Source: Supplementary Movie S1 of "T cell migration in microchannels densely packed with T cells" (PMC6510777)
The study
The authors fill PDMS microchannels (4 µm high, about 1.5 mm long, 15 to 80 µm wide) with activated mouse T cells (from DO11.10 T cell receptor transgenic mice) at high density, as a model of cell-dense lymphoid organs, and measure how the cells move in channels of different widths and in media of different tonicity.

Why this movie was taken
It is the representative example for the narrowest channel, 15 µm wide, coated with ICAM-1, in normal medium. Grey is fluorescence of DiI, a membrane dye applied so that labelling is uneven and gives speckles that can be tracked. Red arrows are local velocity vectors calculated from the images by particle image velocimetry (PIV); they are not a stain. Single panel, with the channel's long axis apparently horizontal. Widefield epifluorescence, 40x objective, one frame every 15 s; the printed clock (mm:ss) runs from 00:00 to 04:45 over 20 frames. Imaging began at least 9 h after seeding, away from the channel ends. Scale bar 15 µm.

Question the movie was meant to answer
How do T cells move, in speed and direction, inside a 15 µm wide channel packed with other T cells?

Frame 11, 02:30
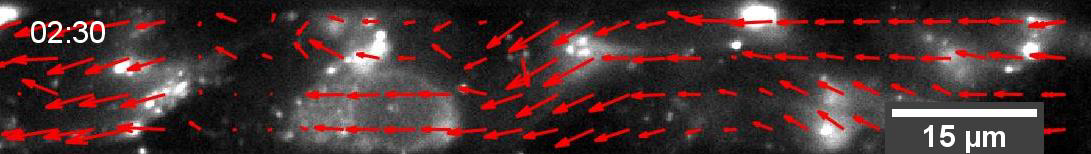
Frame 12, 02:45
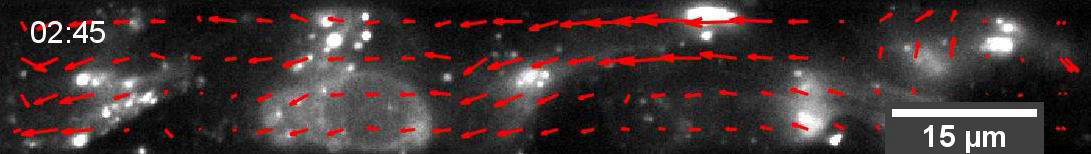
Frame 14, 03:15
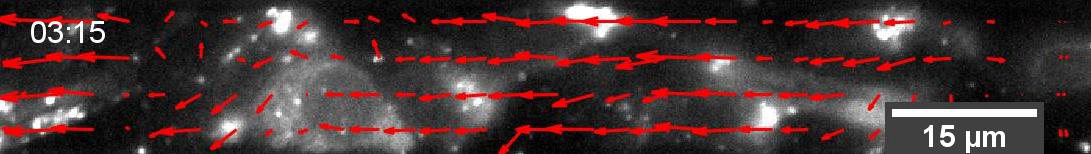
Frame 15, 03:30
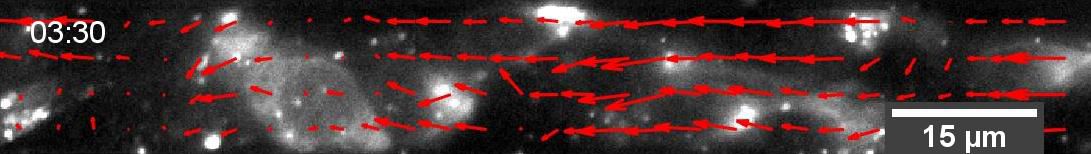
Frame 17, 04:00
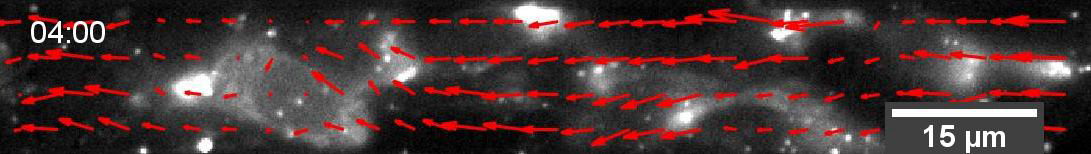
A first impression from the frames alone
One wall lane moves in shared pulses while the opposite lane stays steady. Seen: two labelled cells on the same wall, about 25-30 µm apart, speed up and slow down in nearly the same steps. The bright wall-side cell covers roughly 7, 5, 3, 1.5, under 1, 3, then 2 µm per 15 s from 02:45. The speckled cell behind it covers roughly 6, 5, 3, 3, 4, 6-7, then 3-4 µm. Both sprint at 02:45-03:00, fade by 03:30 and rebound at 04:00-04:15, although they differ at 03:45-04:00. The speckled patch on the opposite wall meanwhile keeps about 2-3.5 µm per step, so frame-timing errors cannot explain the pulses. Inference: cells in one lane may be mechanically linked through unlabelled neighbours or a pressure-like push, with little coupling between lanes even at 15 µm width. The notes describe individual speeds and do not report this shared rhythm. Distances are read by eye and the pulse count is tiny.

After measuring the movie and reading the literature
Two same-wall T cells share one sprint
Two T cells about 25-30 µm apart on one wall of a packed channel sprinted in the same half-minute, but this was one event in one pair of cells and no shared rhythm along that wall could be shown.

What counts against the claim comes first: it rests on one pair of cells, one clear shared sprint and one movie, and the test the first reader named, same-wall above cross-wall correlation, is not met in that movie.

In this 15 µm channel packed with T cells nearly everything moves left. Two labelled cells on the upper wall, 25-30 µm apart, seemed to surge together while a lower-wall patch stayed steady. The distances hold up: 7.1, 5.0, 3.3, 1.9, 0.65, 2.5, 1.9, 2.1 µm per 15 s for the bright cell and 7.2, 4.3, 2.9, 3.4, 4.5, 6.5, 3.0, 3.0 for the follower, against 2.2-3.7 for the lower patch. Fixed debris stays put, so the sprint is real motion.

The rhythm does not hold up. The correlation is 0.56 over eight steps (p = 0.078) and 0.05 without the step at 02:45-03:00. Over the longer overlap it is 0.35. The bright cell built up speed for over a minute; the follower jumped in one step. The follower accelerated while the bright cell almost stopped. Its second peak coincides with a change in its speckle pattern.

Across the movie, correlation at 22-32 µm is -0.10 on the upper wall, 0.06 on the lower and 0.00 across, all inside the block-shuffled range. A planted shared signal of 2 µm would have been seen; one of 1 µm would not. So strong lane-wide coupling is unlikely here, and weak coupling is not excluded.

Some measurements went the other way. After detrending, one lane of the hypotonic channel (0.14, p = 0.012) and one of the hypertonic channel (0.20, p = 0.005) exceed their nulls, without correction for about 24 tests. They are far below the planted signal and come from altered media. The 60 µm movie proved insensitive and is not used.

Two cells with their own fluctuating speed that peaked together once is the simplest account. The bright patch stretches and shortens across its sprint, suggesting body extension and contraction; that is inference, and no force or contact was measured. Surging under confinement is known in tumour cells (PMC6627020), though Dictyostelium in channels moves steadily (PMC4262208). The source paper reports one-way collective motion and minimal force propagation, and none of its six main figures shows speed correlations; its supplementary figures could not be seen. I rate the coincidence real and the linked-lane rhythm unsupported.

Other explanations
1. Mechanical linkage or push along a wall (about 12%). For: same-frame peak; weak detrended same-wall excess in 2 of 4 lanes of S6 and S8, with cross-wall -0.13 and 0.04. Against: none in the 2 lanes of the movie where the claim was made; the excess is well below the 0.50-0.66 of a planted 2 µm signal in S6 and S8; uncorrected for about 24 tests; both movies have altered tonicity. Raw (not detrended), only S8 top reaches p = 0.035.

2. Local crowd event irrespective of wall (about 10%). For: two mid-channel speckles also ran at 4-6 µm per step near then: one ahead at 02:15-03:00 (5.0, 5.0, 4.2), one between the wall cells at 03:00-03:45 (hand positions 5.5, 5.0, 4.7). Against: staggered and few.

3. Frame timing, stage drift or bulk flow (under 1-2%). Against: the opposite patch does 2.4 µm in the same step; fixed debris stays vertical in kymographs; the authors report no bulk convection.

4. Tracking error (about 1-2% for the shared sprint; 20-25% for the speckled cell's second peak).

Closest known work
PMC6510777 (source, opened) is nearest: same movie, one-way collective motion, weak short-range interactions. It does not test speed correlation between cells.

PMC6627020 (opened, passages): HT1080 tumour cells in confinement show speed oscillations tied to nuclear deformation and recoil. Same: surging single cells under confinement. Different: cell type, no neighbour synchrony.

PMC4262208 (opened, passages): Dictyostelium in narrow channels touches both walls and moves at constant speed. Different: single cells, no crowd; it also shows that confined amoeboid motion need not surge.

PMC4865483 (review, opened, passages): confined T cells use intermittent contacts and continuous actomyosin-driven deformation. No lane rhythm.

Searches for cell trains, velocity correlation and lanes returned no paper on shared pulses in packed T cells. What is left as new: only one coincident sprint, which does not amount to a finding.

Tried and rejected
- S2 (60 µm) walls: same-wall r -0.11 and -0.03, but a planted 2 µm signal gave only 0.04-0.14, so this is no evidence of absence and is withdrawn.
- First block-matching pass had a loose threshold and low power (planted 2 µm gave 0.18); repeated with a stricter one.
- Simple time-shift nulls in a check were too narrow (for example S6 bottom 0.08 against ±0.02); replaced by block shuffling.
- Automatic tracks (53-72 per movie) overlap and rarely break, so their standard errors are too small; used only for same-wall against cross-wall.
- Lagged correlation did not rescue the link.

